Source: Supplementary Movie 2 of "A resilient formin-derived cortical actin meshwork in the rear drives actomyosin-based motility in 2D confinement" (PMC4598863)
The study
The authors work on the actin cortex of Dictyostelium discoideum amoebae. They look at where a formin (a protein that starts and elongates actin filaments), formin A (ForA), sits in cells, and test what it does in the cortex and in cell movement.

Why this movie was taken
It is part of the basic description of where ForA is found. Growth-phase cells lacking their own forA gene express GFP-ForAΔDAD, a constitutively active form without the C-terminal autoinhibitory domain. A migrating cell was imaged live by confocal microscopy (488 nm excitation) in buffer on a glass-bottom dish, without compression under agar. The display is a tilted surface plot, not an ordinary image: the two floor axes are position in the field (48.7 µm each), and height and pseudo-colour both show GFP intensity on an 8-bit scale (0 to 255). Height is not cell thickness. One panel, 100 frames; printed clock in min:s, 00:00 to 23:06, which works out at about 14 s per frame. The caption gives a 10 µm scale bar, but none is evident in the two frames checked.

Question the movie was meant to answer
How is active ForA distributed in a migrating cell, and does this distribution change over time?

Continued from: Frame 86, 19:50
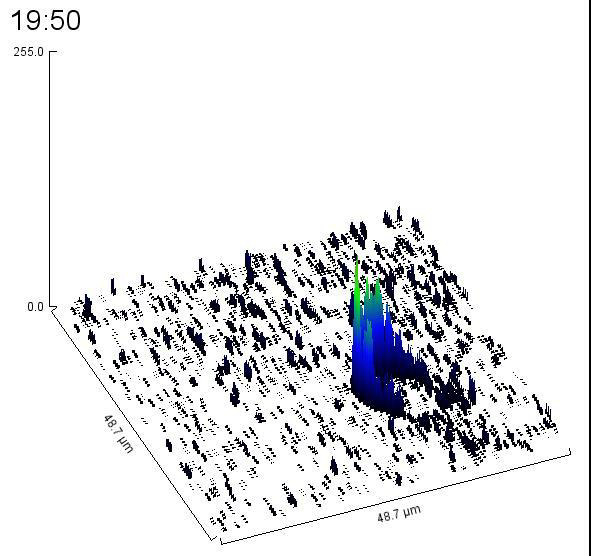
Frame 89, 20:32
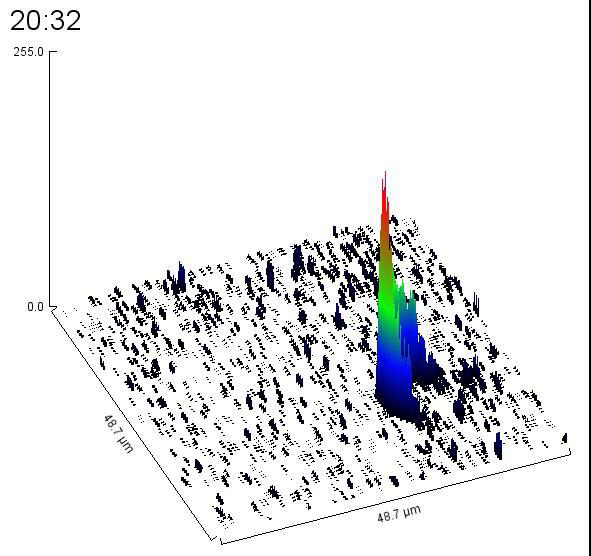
The rear cortex now retracts more decisively, and active ForA gathers into one of the tallest clusters of the movie. The rear advances roughly 1 µm in each of the first two 14 s steps and about 1.4 µm in the last, while the faint front gains little, so the cell probably becomes more compact. Its path is now oblique, roughly 40-50° from that of 10:02-13:46 and bent toward the opposite flank. The GFP-ForAΔDAD peak rises from about 140 to 165 by 20:04, 180 by 20:18 and 220 by 20:32. The slow advance I said failed to regather ForA was therefore the start of a delayed regathering.

The flanks behave differently. The opposite flank's low tail disappears by 20:32. The first flank's wall breaks into separate maxima by 20:18 and then shortens, but its part next to the cluster stays about as tall. Loss of the far ends fits ForA being drawn inward by cortical flow and rear contraction. The steepest rise coincides with the largest rear step, so crowding by shrinkage could explain much of it; recruitment or a focus shift may contribute.

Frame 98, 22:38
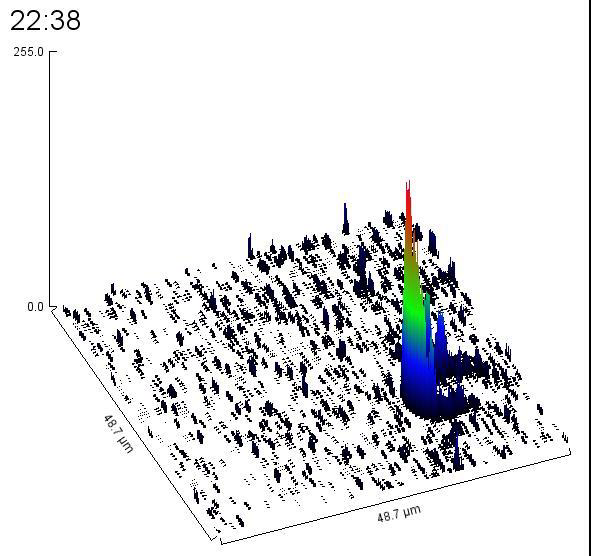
Active ForA goes through a shallow loosening and regathering as the rear pauses and then advances again. The rear moves about 1 µm by 21:00, stalls until about 21:28, then creeps forward another 2-3 µm. The GFP-ForAΔDAD peak stays near 230 at 20:46, wavers around 200-210 through the stall, sags to about 180 by 21:56, then returns to roughly 220 at 22:24 and 22:38. The lowest point comes just after the rear has begun to creep again, and recovery comes as it goes on moving, probably through cortical relaxation followed by contraction and inward flow. The dip is much smaller than at 14:00, so most ForA stays concentrated.

The first flank separates into distinct maxima that shrink by 22:38. The opposite flank, whose tail had vanished at 20:32, regains a low wall from 21:28 that persists after the peak recovers. This fits local redistribution or rebinding better than uniform focus drift. By 22:38 low signal on both flanks runs forward from the cluster, outlining the cell, but no ForA accumulates at its faint front.

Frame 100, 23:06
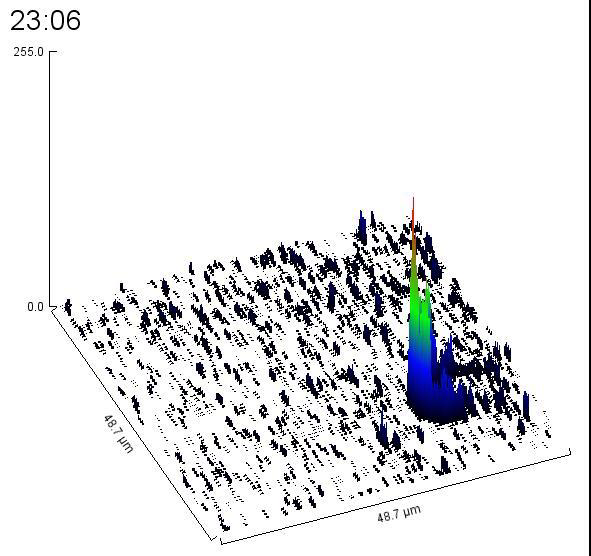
As the movie ends, active ForA begins to loosen from its rear cluster again while the rear cortex slows, advancing only about 1 µm in 28 s. The GFP-ForAΔDAD peak falls from about 220 to 180 by 22:52. At 23:06 a thin spike reaches about 190, but the maximum beside it stands near 115-130, so most of the cluster has sunk more than its tip suggests. Meanwhile the low wall on the opposite flank, shortened at 22:52, rises and thickens beside the cluster, and the first flank's isolated maximum shrinks. Gain beside loss again suggests sideways spreading or local rebinding as the rear cortex relaxes, but it rests on the final frame.

Over 23 minutes, active ForA stays polarized to the rear, moving to a new rear when the cell turns. It repeatedly loosens and regathers, only loosely in step with rear stalls and advances, and never builds up lastingly at the front. Constitutive activity therefore does not abolish its spatial confinement; what retains it there, and whether it drives contraction, this movie cannot show.

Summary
Active ForA occupies the rear cortex of the crawling amoeba, where it probably supplies unbranched filaments that help the cortex withstand contraction and internal pressure. GFP-ForAΔDAD starts as a cortical arc (00:00), and by 01:38 the cell's travel shows that this arc is the rear. The cluster moves with the cell and repeatedly loosens and regathers, for example at 04:40 and 05:50, at 08:38 and 10:30, and at 14:00 and 14:14. Peaks range from about 80 to 230. Individual loosenings often coincide with a stalled rear or an extending front, and regatherings with rear advance, but the coupling is weak: rear advance and change in peak are unrelated from one 14 s step to the next, and only loosely related when averaged over three.

Seen together, the frames settle the turn I treated cautiously: it is two turns of roughly 90° each. The cell travels one way until about 07:14, then at right angles to that until about 10:02, then largely back, bending by about another 40-50° later. At the first turn ForA extends along a flank that becomes the rear (06:46-07:42). At the second the rear arc swings round and contracts onto the side that originally led (09:06-10:02). ForA's polarity thus follows the new direction each time. The front never accumulates lasting ForA.

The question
Active ForA lies along the cortex and is concentrated at the rear, with variable extension along the flanks and near-background signal at the front. This rear position persists for 23 minutes, while the amount, spread and orientation change. The movie answers the distribution question clearly for this cell: 00:00 to 01:38 identifies the rear, 08:38 shows a broad arc, 11:54 a compact cluster on the reoriented rear, and 17:44 and 23:06 continued rear polarity during later travel. Companion movies agree: in two other cells with this construct the bright arc faces away from the protrusions, whereas full-length GFP-ForA is spread through the cytoplasm, so the cortical pattern depends on releasing autoinhibition. The dynamics are answered partly, because a single plane cannot separate recruitment from flow, crowding or focus. The movie cannot show function.

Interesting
The rear identity seems to move around the cortex. Between 06:46 and 10:58 ForA shifts about half-way round the cell during a near-reversal, without an obvious ForA-free interval. In a companion movie of a turning cell it likewise lingers along one flank before the new rear brightens. Rear cues may therefore be displaced rather than rebuilt. A membrane lipid is one candidate: ForA has an N-terminal C2 domain, a type thought to bind phospholipids [PMC555941], and back-to-front gradients of PI(4,5)P2 and PI(3,5)P2 help shape the back of Dictyostelium cells [PMC8855053]. I am fairly confident of the shift, but not of whether it leads the turn. Imposing a turn with a moved chemoattractant source, while imaging ForA with front, rear and lipid markers, would test the order.

Loosening and regathering recur irregularly, with the main minima about 2-4 minutes apart and no clear period. This may reflect episodes of cortical contraction, but the weak link to rear movement keeps confidence low to moderate, with one cell and possible focus effects. Imaging ForA with myosin II and actin in fast z-stacks, with and without myosin inhibition, would test this.

ForA can concentrate within 14 s with little rear shrinkage (11:26-11:40, 14:00-14:14), suggesting recruitment or cortical flow. Confidence is low to moderate. Photobleaching or photoconverting the rear or flank pool, with whole-cell quantification, would separate these.

